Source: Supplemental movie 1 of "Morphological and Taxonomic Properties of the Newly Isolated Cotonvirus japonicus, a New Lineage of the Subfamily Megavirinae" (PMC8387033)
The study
The authors isolated cotonvirus, a giant virus of the family Mimiviridae, from canal water in Japan. They examine its particles, genome, host range and infection cycle in the amoeba Acanthamoeba castellanii.

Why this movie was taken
It is the time-lapse used for kinetic analysis of the amoebae. Four labelled panels: mimivirus-infected (Mimivirus shirakomae, top left), megavirus-infected (Megavirus musashi, top right), cotonvirus-infected (bottom left) and non-infected control (bottom right). Cells were seeded at 5,000 per well in a 24-well plate, with virus at MOI 100. Phase contrast, 4x objective, no fluorescent marker. One frame per minute for 36 h (2,160 frames); 1 s of movie is 1 h. No clock or scale bar. Red and blue marks are drawn over the images; they are probably cell outlines and tracks from the authors' PKA3 software, which measures cell number, movement per frame, size and circularity, but the paper does not explain the colours.

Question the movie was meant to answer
How do the number, movement, size and shape of the amoebae change over time in each condition?

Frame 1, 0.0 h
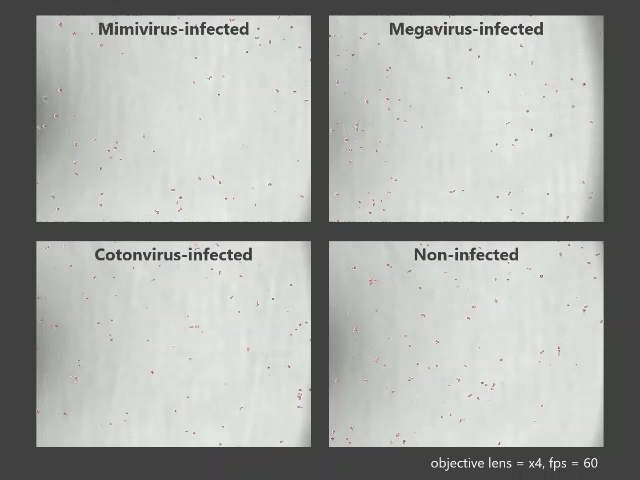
Acanthamoeba castellanii is a free-living amoeba that crawls by actin-driven protrusion, feeds by phagocytosis and divides by binary fission. Giant viruses exploit that feeding: in other work, mimivirus-like particles, large enough to be engulfed like bacteria, enter in phagosomes, open, and release their core into the cytoplasm. DNA replication and particle assembly then take place in a cytoplasmic viral factory, and the host usually rounds up and lyses. At MOI 100 nearly every amoeba should meet virus early, so infection should be roughly synchronous, and differences between panels should reflect how fast each virus disables its host. The uninfected well shows what crawling and division do to the same measurements.

At the start, the amoebae are sparse in all four wells, mostly single with a few pairs or small clusters, leaving ample open surface to crawl and multiply on. Infected and uninfected populations look broadly alike, with small, compact bodies and no obvious infection-specific change. The compact shape may mean that they have not fully spread since seeding, but 4x hardly resolves pseudopodia. Virions and factories are also beyond this view, so infection will have to be read from cell behaviour, and one frame cannot yet show motility.

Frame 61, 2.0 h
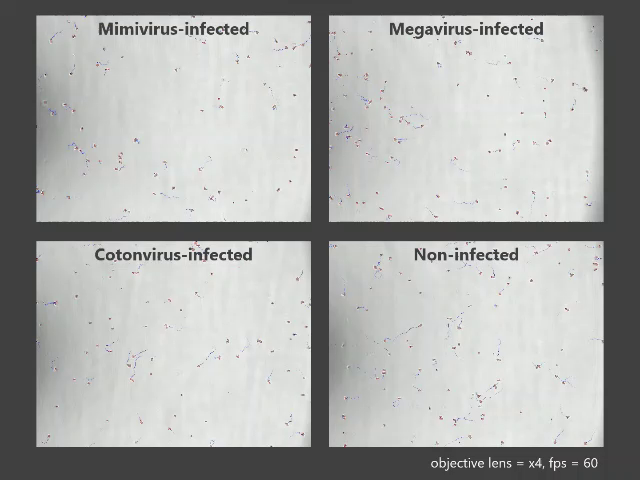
The amoebae are now crawling in all four wells, so the host's actin machinery is still working two hours into the infection. Many cells trail winding tracks several cell lengths long, while others barely leave their place, such as several in the megavirus well. Stationary cells also occur in the uninfected well, so standing still is not yet a sign of infection. The tracks are short at first and longer from about 1 h, which could mean that cells are spreading and speeding up after seeding, although tracks also need time to accumulate.

The longest paths seem to be in the uninfected well, but cells vary too much to call this a viral effect. Cell density has not clearly changed in any well, with no obvious wave of division or lysis. In other mimivirus infections, these hours cover uptake, core release and early viral transcription, before large factories form. The infected amoebae are probably in that phase, still behaving normally.

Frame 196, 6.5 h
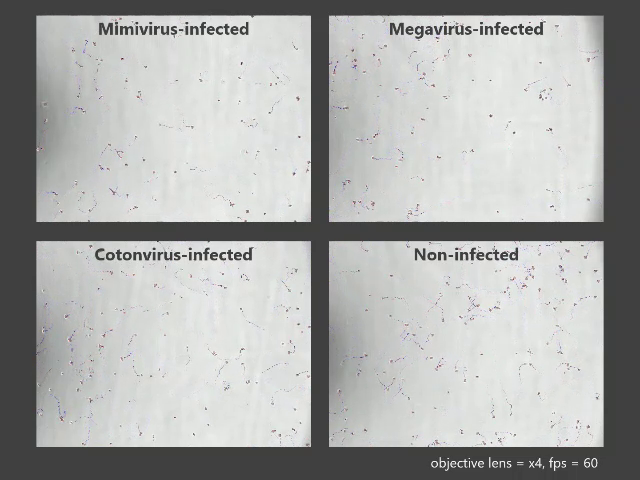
The amoebae are still crawling in every well at 6.5 h, and more of them travel than at 2 h, so none of the three viruses has stopped the host's motility machinery. The tracks drawn at 2 h have been replaced by new ones, so they report recent movement rather than a growing record. Winding paths remain in all the infected wells and are clearest in the cotonvirus well. The first hint of slowing appears in the mimivirus and megavirus wells late in the interval: about a quarter of their cells now stay in place for 20 minutes, against fewer than a fifth in the control and cotonvirus wells.

The uninfected field now holds roughly a third more amoebae than at 2 h, with a loose gathering near its upper right that built up from about 5 h. Binary fission probably contributes, but crawling into the field could too, and no single division can be resolved. The cotonvirus-infected population gains about as much, nearly all of it by 5 h, so early infection probably did not block division at once in that well. The mimivirus and megavirus fields show no lasting gain. In other mimivirus infections, cytoplasmic factories are growing by this stage. If that holds here, the cells keep crawling while replication is under way. There is no mass rounding or loss of cells yet.

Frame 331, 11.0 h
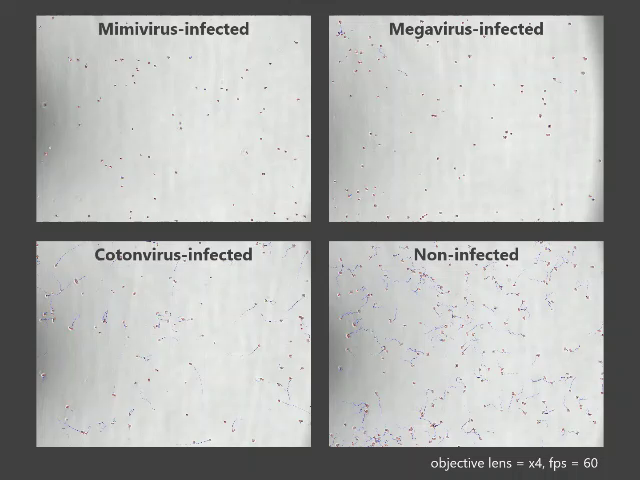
Mimivirus and megavirus have now immobilised most of their hosts, while the cotonvirus-infected amoebae keep crawling. The first two viruses act almost together: in both wells, half the loss of movement has happened by about 8 h. They differ in the tail. Mimivirus-infected cells are nearly all still by about 9.5 h, whereas some megavirus-infected stragglers, many of them in one crowded corner, crawl on past 10 h. In earlier work, another mimivirus (APMV, MOI 10) halved amoeba speed by about 4.5 h but took 15 h to stop every cell (PMC11285858), so the stop here is later but more abrupt. The arrested bodies look slightly smaller and darker, which fits rounding, and many keep the same places through 11 h, so they have stopped without widespread lysis or detachment. Probably the expanding factory and diversion of host gene expression disrupt actin turnover and adhesion, but motility alone cannot separate that from early cell death.

Cotonvirus-infected cells still draw long tracks, and as few of them stay in place as at 6.5 h. Yet their number has been flat since about 5 h, at roughly one and a half times the start, so division is probably blocked hours before crawling is. The uninfected population has grown by more than half since 6.5 h while staying motile, so the arrest is not due to ageing of the culture or the imaging.

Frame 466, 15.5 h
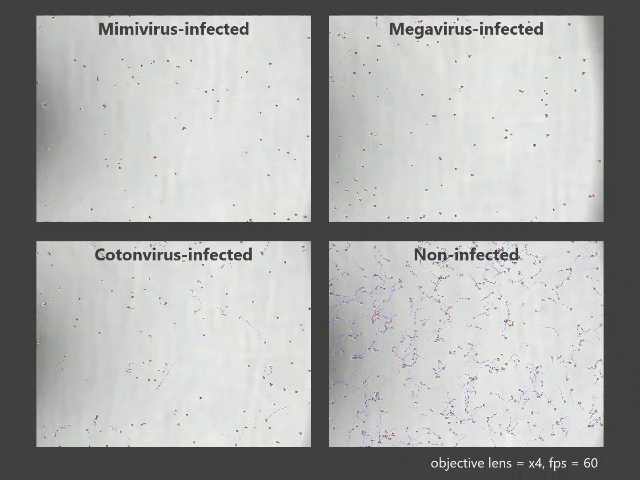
Cotonvirus is now shutting down its host's crawling, about 7 h after the other two viruses did. Long tracks are still common among cotonvirus-infected amoebae until about 13.3 h. They then become sparser; the shutdown is half complete by about 14.5 h, and by 15.5 h roughly half the cells are compact dots that stay in place, while a few still travel far. This uneven stop suggests that cells reach the disabling stage at different times, probably through differences in uptake or in the pace of replication. The population has neither grown nor clearly fallen.

Mimivirus- and megavirus-infected cells stay arrested, and the last megavirus stragglers stop at about 12 h. Megavirus-infected bodies keep their number, but mimivirus-infected ones begin to thin from about 13 h, so their first losses come several hours after arrest; intact cells and dead remnants look alike here. Some mimivirus-infected cells have changed position without drawn tracks, possibly drifting on weakened adhesion.

The uninfected amoebae keep multiplying and crawling, filling the field more densely, so the cotonvirus slowdown is most likely viral.

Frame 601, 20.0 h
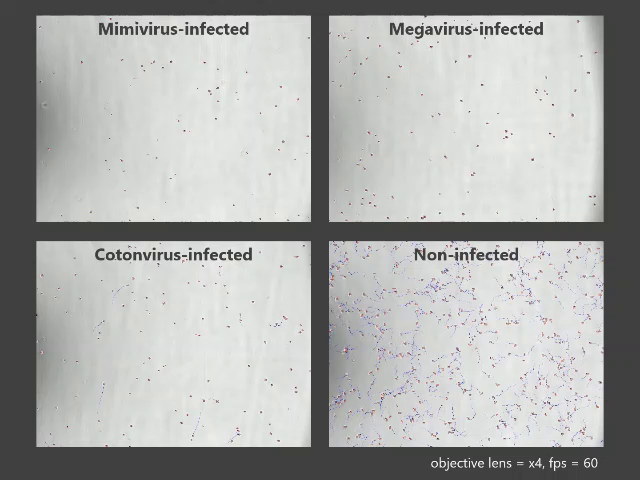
Cotonvirus has now immobilised most of its hosts, but the shutdown is still incomplete. Winding tracks remain scattered through about 17.7 h, then become few, and by 20 h most bodies are compact and trackless. The shift from widespread crawling to near-arrest thus takes several hours, which supports cells reaching the disabling stage at different times. The few remaining tracks are long and gently curved, point different ways and sometimes turn back. This fits surviving crawlers with working actin better than bodies carried by a common flow. Cotonvirus-infected cells show no mass loss, so arrest again precedes any widespread lysis.

Mimivirus-infected bodies have fallen by about a quarter since 15.5 h, probably through early breakdown or detachment, although missed outlines could exaggerate this. Megavirus-infected bodies keep their number. In both wells a third or more of the arrested bodies slowly shift by about a body width or more over two hours, nearly all toward the same side, while their neighbours stay fixed. A shared direction without tracks points to passive drift of weakly attached cells, and the fixed neighbours argue against movement of the whole field.

The uninfected amoebae keep crawling and grow denser, probably through continued fission, so crowding has not yet stopped their movement.

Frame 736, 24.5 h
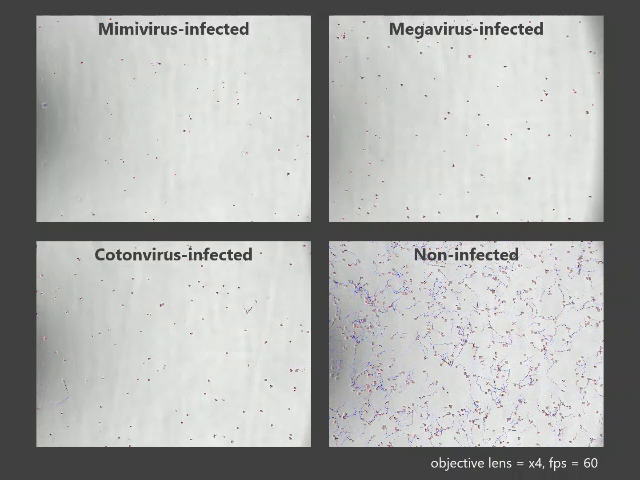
Cotonvirus has now brought its host's crawling almost to a halt. Isolated tracks still appear through 22.3 h, and only a few remain at 24.5 h. Most cotonvirus-infected bodies stay compact, many in the same positions as at 20 h, so the arrested cells have not yet broken up or detached en masse.

The hosts that stopped earlier now look further along. Mimivirus-infected bodies are fewer, smaller and often faint, strengthening the earlier hint of breakdown. Megavirus-infected bodies are also thinning out, and several have shrunk to small dots, although larger ones persist. Probably these amoebae are lysing or shrivelling many hours after they stopped moving. Loss of adhesion or missed outlines could add to the decline, and virus release cannot be seen here.

The uninfected amoebae grow somewhat denser and keep making winding tracks, with open surface still between them. Continued fission probably supplies the new cells, and neither crowding nor nutrient depletion has visibly stopped their crawling.

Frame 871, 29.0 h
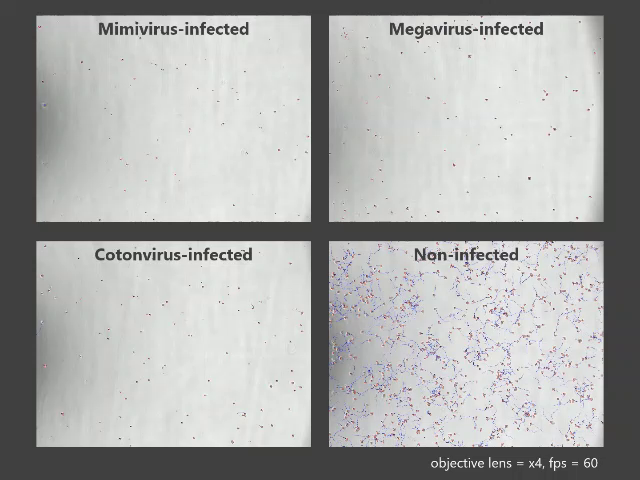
Cotonvirus-infected amoebae have now essentially stopped crawling: the last long tracks seen at 24.5 h are gone, with at most short marks left. Their bodies also look somewhat fewer and smaller, several of them faint, so this population may be starting the decline already seen in the other two wells. Many still persist as compact dots, which argues against a sudden, synchronous burst.

Mimivirus-infected bodies remain immobile, many in the same places, and are mostly small and pale, with little further loss. Probably these are spent cells or remnants still stuck to the plastic. Megavirus-infected bodies thin and shrink a little more, while a few large, dark ones persist, so breakdown seems gradual and uneven. Detachment or missed outlines could still contribute.

Uninfected amoebae keep crawling and grow modestly denser. Their loose gatherings form and disperse in different places, which suggests transient encounters between motile cells rather than stable aggregation or a mass switch to immobile cysts.

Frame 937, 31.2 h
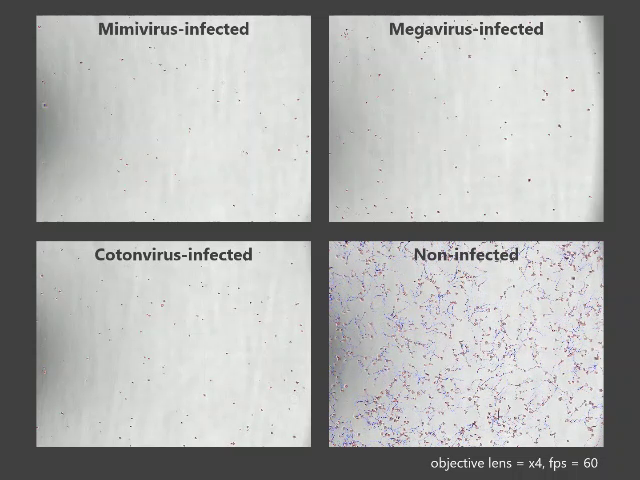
All three infected populations remain arrested, so the viral block on crawling shows no sign of reversing: no long tracks return. Cotonvirus-infected bodies stay small and compact, many at their 29 h positions, with at most slight further thinning. The decline suspected at 29 h is therefore slow, if it is real, and no burst of lysis follows the final arrest. Mimivirus-infected remnants change little. In the megavirus well, some bodies have shrunk or become fainter while a few large, dark ones persist. This fits gradual, uneven breakdown of spent hosts, although slight shifts of some bodies suggest that weakened adhesion also contributes.

The uninfected amoebae keep crawling along winding tracks, and their gatherings redistribute, becoming denser near the bottom of the field late in the interval as other areas open up. Their number shows no clear gain, but two hours is short compared with Acanthamoeba doubling times in other work, so this need not mean that fission has stopped.

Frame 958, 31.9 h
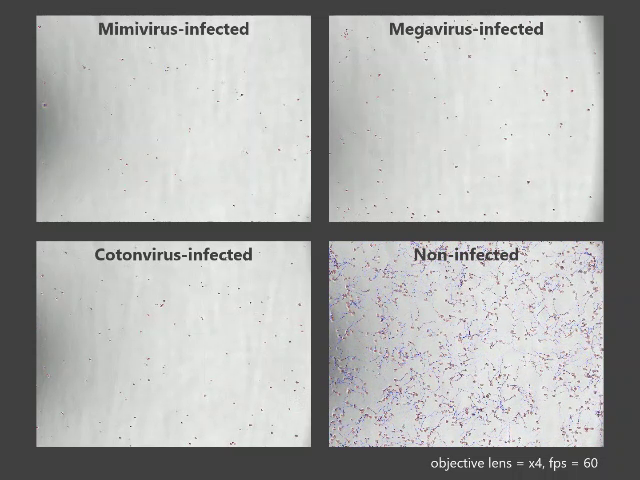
The uninfected amoebae keep reshuffling by crawling, and this short interval shows how brief their gatherings are. A dense knot of cells near the bottom of the field is clearest at about 31.5 to 31.7 h and has loosened by 31.9 h, while patches of open surface shift elsewhere. Turnover within tens of minutes supports the earlier reading of passing encounters between motile cells, with no lasting adhesion or mass encystment. Their number does not clearly change, as expected over 40 minutes, and no division can be resolved.

The infected populations remain arrested, with no long tracks. Most mimivirus-, megavirus- and cotonvirus-infected bodies keep their places. A few shift slightly, become fainter or are no longer seen. One mimivirus-infected body darkens and creeps about two body widths past its fixed neighbours; it could be a loosely attached remnant or a barely motile survivor. The other small displacements probably reflect remnants drifting rather than recovered crawling. Losses this small may also come from missed outlines, so they do not establish further lysis.

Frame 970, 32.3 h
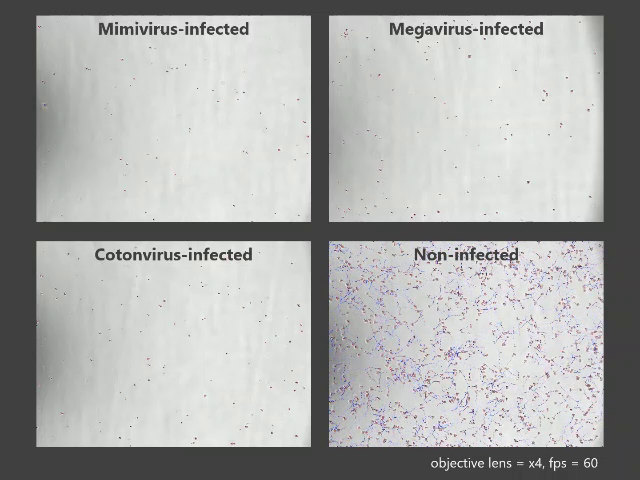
The uninfected amoebae are still crawling actively, and their spacing changes within minutes. An open patch right of centre, widest at about 32.0 h, is partly recolonised by 32.2 h, while cells nearby first form a loose streak and then a small, track-rich knot that is still there at 32.3 h. The earlier gathering near the bottom has largely spread out. Because gaps and knots form in new places while long tracks persist, random crawling and chance contact could account for the pattern; a local cue such as patchy food cannot be excluded, but no stable aggregate forms. Cell number does not clearly change over these 24 minutes.

All three infected populations remain arrested, with most bodies at the same positions and no long tracks. The dark body in the mimivirus well has shifted slightly further and looks smaller, but it is still present, so it was not a passing overlap.

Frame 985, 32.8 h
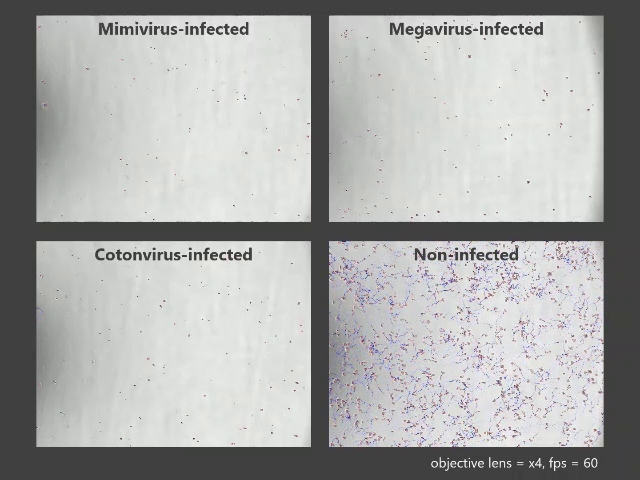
The uninfected amoebae keep redistributing by crawling, and no gathering lasts. The small knot near the middle of the field loosens by about 32.5 h. Meanwhile another forms near the top, is tightest at about 32.5 to 32.6 h, and spreads into a broad, loose band by 32.8 h, as cells also collect lower down, right of centre. Long tracks run through these groups, so their members are still moving, which again fits passing encounters better than firm adhesion or encystment. Cell number does not clearly change in half an hour, so fission cannot be judged.

The infected populations stay arrested, most bodies holding their positions. A short track appears at the shaded edge of the cotonvirus well, where a drifting remnant or a tracking error is at least as likely as a surviving crawler. A few mimivirus- and megavirus-infected bodies shift or fade slightly, probably through weak attachment or missed outlines, with no sign of a new wave of lysis.

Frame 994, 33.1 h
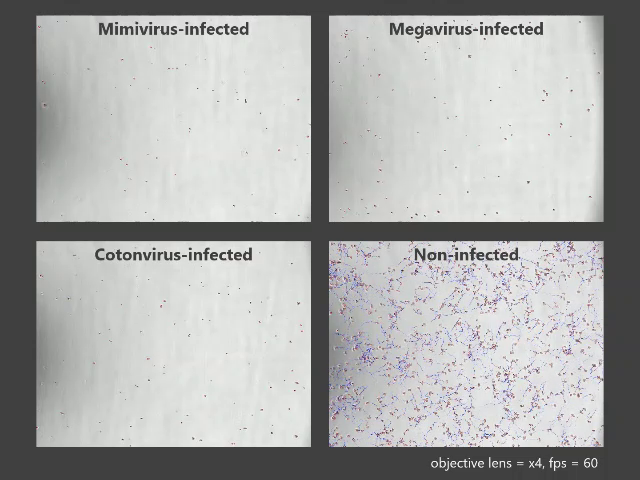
The uninfected amoebae are still crawling vigorously, and the band near the top has proved as temporary as the earlier gatherings. It tightens a little at about 32.9 h, then loosens by 33.1 h, while track-rich groups stand out toward the left side and open surface shifts between them. The group lower down, right of centre, has also spread out. This again fits motile cells meeting and separating, and about 20 minutes is too short to judge fission.

All three infected populations remain arrested, with most bodies in place. The short track at the edge of the cotonvirus well is gone and no crawling follows, which weakens the case for a surviving crawler there. In the mimivirus well, the slowly creeping dark body, which looked like two close dots at 32.8 h, is now a single elongated one a little further along. Changing shape as it moves leaves room for a barely motile survivor, though a tumbling remnant or a loose pair would look the same. Other small shifts and fading do not establish further lysis.

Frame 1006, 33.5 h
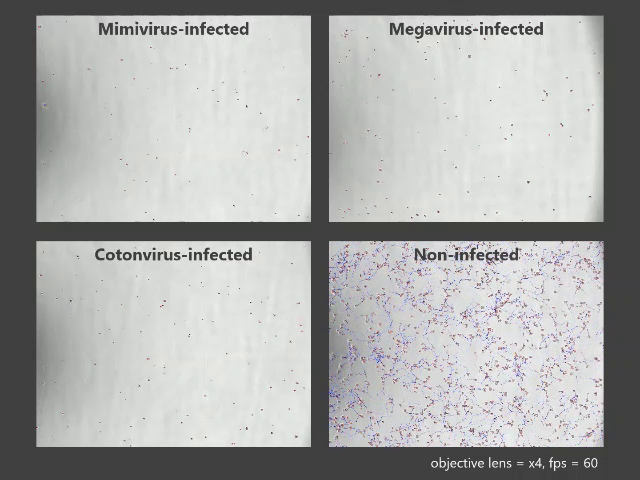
The uninfected amoebae keep crawling and regrouping, but their gatherings do not all turn over at the same pace. A knot above and right of the middle of the field draws together by about 33.2 h and is still tight and track-rich at 33.5 h, and a group toward the left side also outlasts the interval. Lower down, the loose group right of centre partly re-forms into a smaller knot. Long tracks still run through these groups, so their members are probably slowed by contact or by a shared local cue such as food, and have not encysted. Gatherings lasting about 20 minutes remain compatible with passing encounters. Cell number shows no clear change.

The infected populations remain arrested, with no long tracks and most bodies in place. The dark body in the mimivirus well has moved on by about two body widths and is still dark and somewhat elongated, while nearby bodies stay fixed. Its speed is only about a third of an uninfected cell's, so even if it is a survivor it has not recovered normal crawling. Slight shifts elsewhere give no evidence of a new wave of lysis.

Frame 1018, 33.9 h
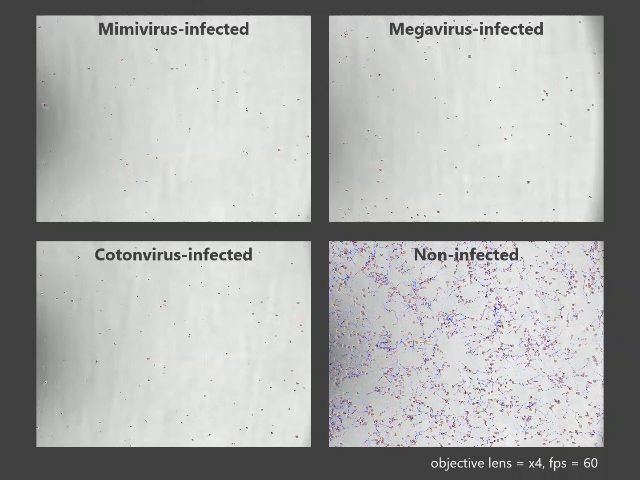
The uninfected amoebae are still crawling and regrouping, and their gatherings again differ in how long they last. The knot above and right of the middle is tightest at about 33.6 to 33.7 h and still recognisable, though looser, at 33.9 h, so it has lasted roughly 40 minutes. The smaller knot below it has dispersed by 33.6 h, while a new track-rich group forms to its left and an open patch widens near the middle. Long tracks continue into and around these groups, so their members have not encysted. The longer-lived knot leaves room for a local cue such as food or brief contact adhesion, but cells joining as others leave could also maintain it. Cell number shows no clear change.

The infected populations remain arrested, with no long tracks and most bodies in place. A few mimivirus- and cotonvirus-infected bodies have faded or are no longer seen, which fits slow loss of spent hosts but could equally be loose remnants drifting or outlines being missed.

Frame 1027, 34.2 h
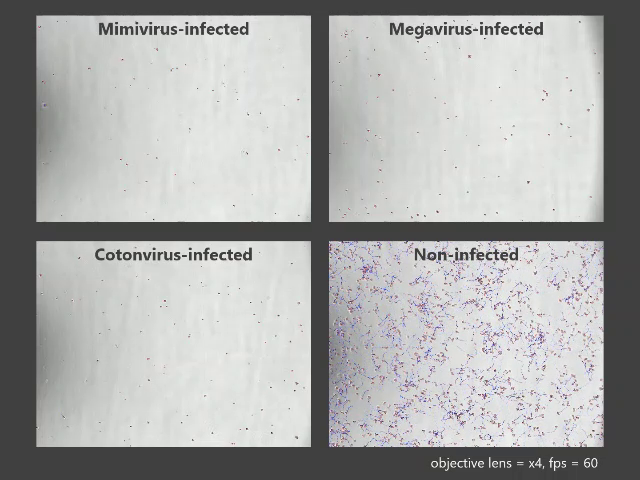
The uninfected amoebae are still crawling and trading one gathering for another. The long-lived knot above and right of the middle breaks up at about 34.0 h, and the group to its left thins as well. Meanwhile, a loose group farther right and slightly lower draws together, is tightest at about 34.1 h and remains recognisable at 34.2 h. The old knot's break-up after less than an hour weakens the case for a lasting cue or firm adhesion there, although a food patch that was used up would look the same. Long tracks persist around the new group, so its members have probably met in passing and have not encysted. Cell number shows no clear change.

The infected populations remain arrested, with most bodies in place. A track mark flickers at a ringed spot on the shaded edge of the mimivirus well. That spot has held its place for many hours, since before most hosts stopped, so it is probably debris or a plate mark and says nothing about crawling. Nothing suggests a new wave of lysis.

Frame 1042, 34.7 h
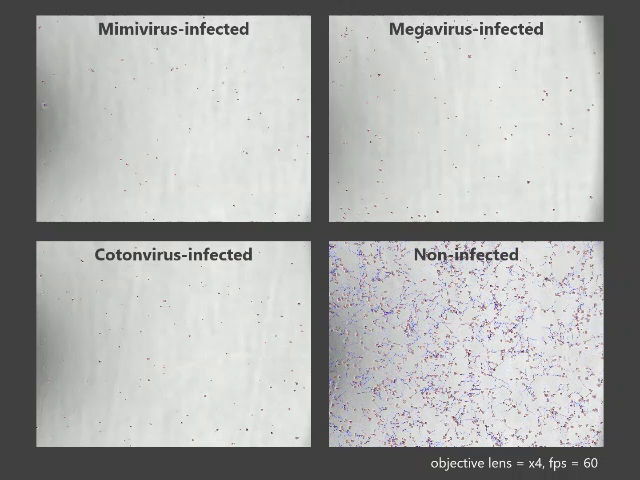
The uninfected amoebae have dispersed their latest gathering and now lie more evenly across the surface. The loose group to the right of the middle thins from about 34.4 h and is no longer distinct by about 34.6 h, while cells crawl into the open patch near the middle and largely fill it. A small track-rich group remains left of the middle at 34.7 h, but nothing as tight as the earlier knots replaces the old one. Because groups and gaps even out together while long tracks persist, random crawling and chance contact explain this better than firm adhesion or encystment. Cell number shows no clear change in half an hour, so fission cannot be judged.

The infected populations remain arrested, with most bodies in place. The marked spot on the shaded edge of the mimivirus well stays fixed, as debris would. Slight shifts and fading elsewhere do not establish further lysis.

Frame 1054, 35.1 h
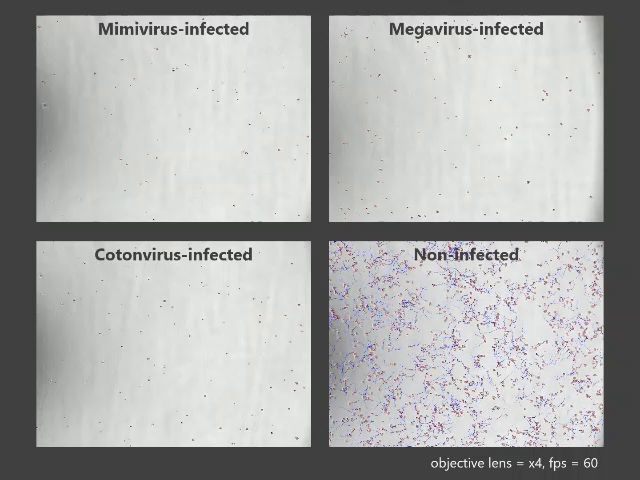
The uninfected amoebae have gone from an even spread back to a patchy one in under half an hour, without pausing their crawling. Gaps open between them from about 34.8 to 34.9 h and are wide by 35.1 h, especially right of the middle, while cells collect into loose, track-rich groups near the top, left of the middle and toward the bottom. This swing weakens any idea that the evening-out at 34.7 h was a settled state. Random crawling with brief slowing at contact could produce it, though attraction to food or to each other cannot be excluded. Persistent long tracks still argue against mass encystment, and cell number shows no clear change.

The infected populations remain arrested, with no long tracks. Most bodies hold their places, but a few, mainly in the mimivirus and megavirus wells, shift or are no longer seen, probably loose remnants drifting or missed outlines.

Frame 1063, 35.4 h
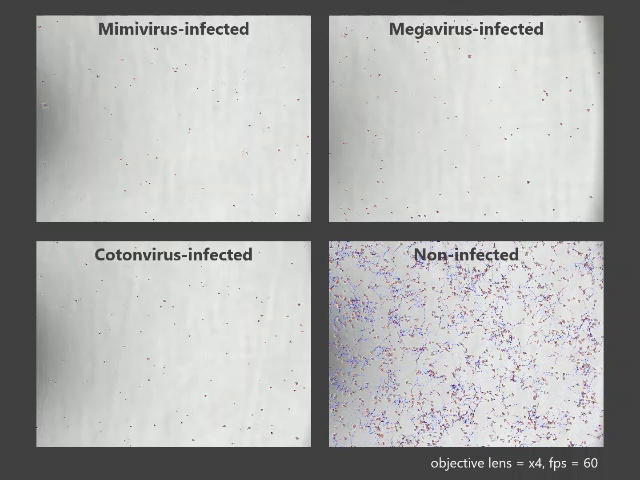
The uninfected amoebae keep crawling and partly undo the patchiness seen at 35.1 h. Cells move into the wide gaps right of the middle, which are narrower and more broken up by 35.4 h, while another opening near the middle is clearest at about 35.3 h and then begins to fill. The loose group near the top thins, but track-rich groups remain toward the left and bottom. Gaps closing in some places as they open in others fits motile cells continually exchanging neighbours, although shared food or brief adhesion could still slow them locally. The long tracks show no mass encystment, and cell number does not clearly change over 20 minutes.

The infected populations remain arrested, most bodies holding their positions with no long tracks. A few mimivirus- and megavirus-infected bodies fade or are no longer seen, probably drifting remnants or missed outlines.

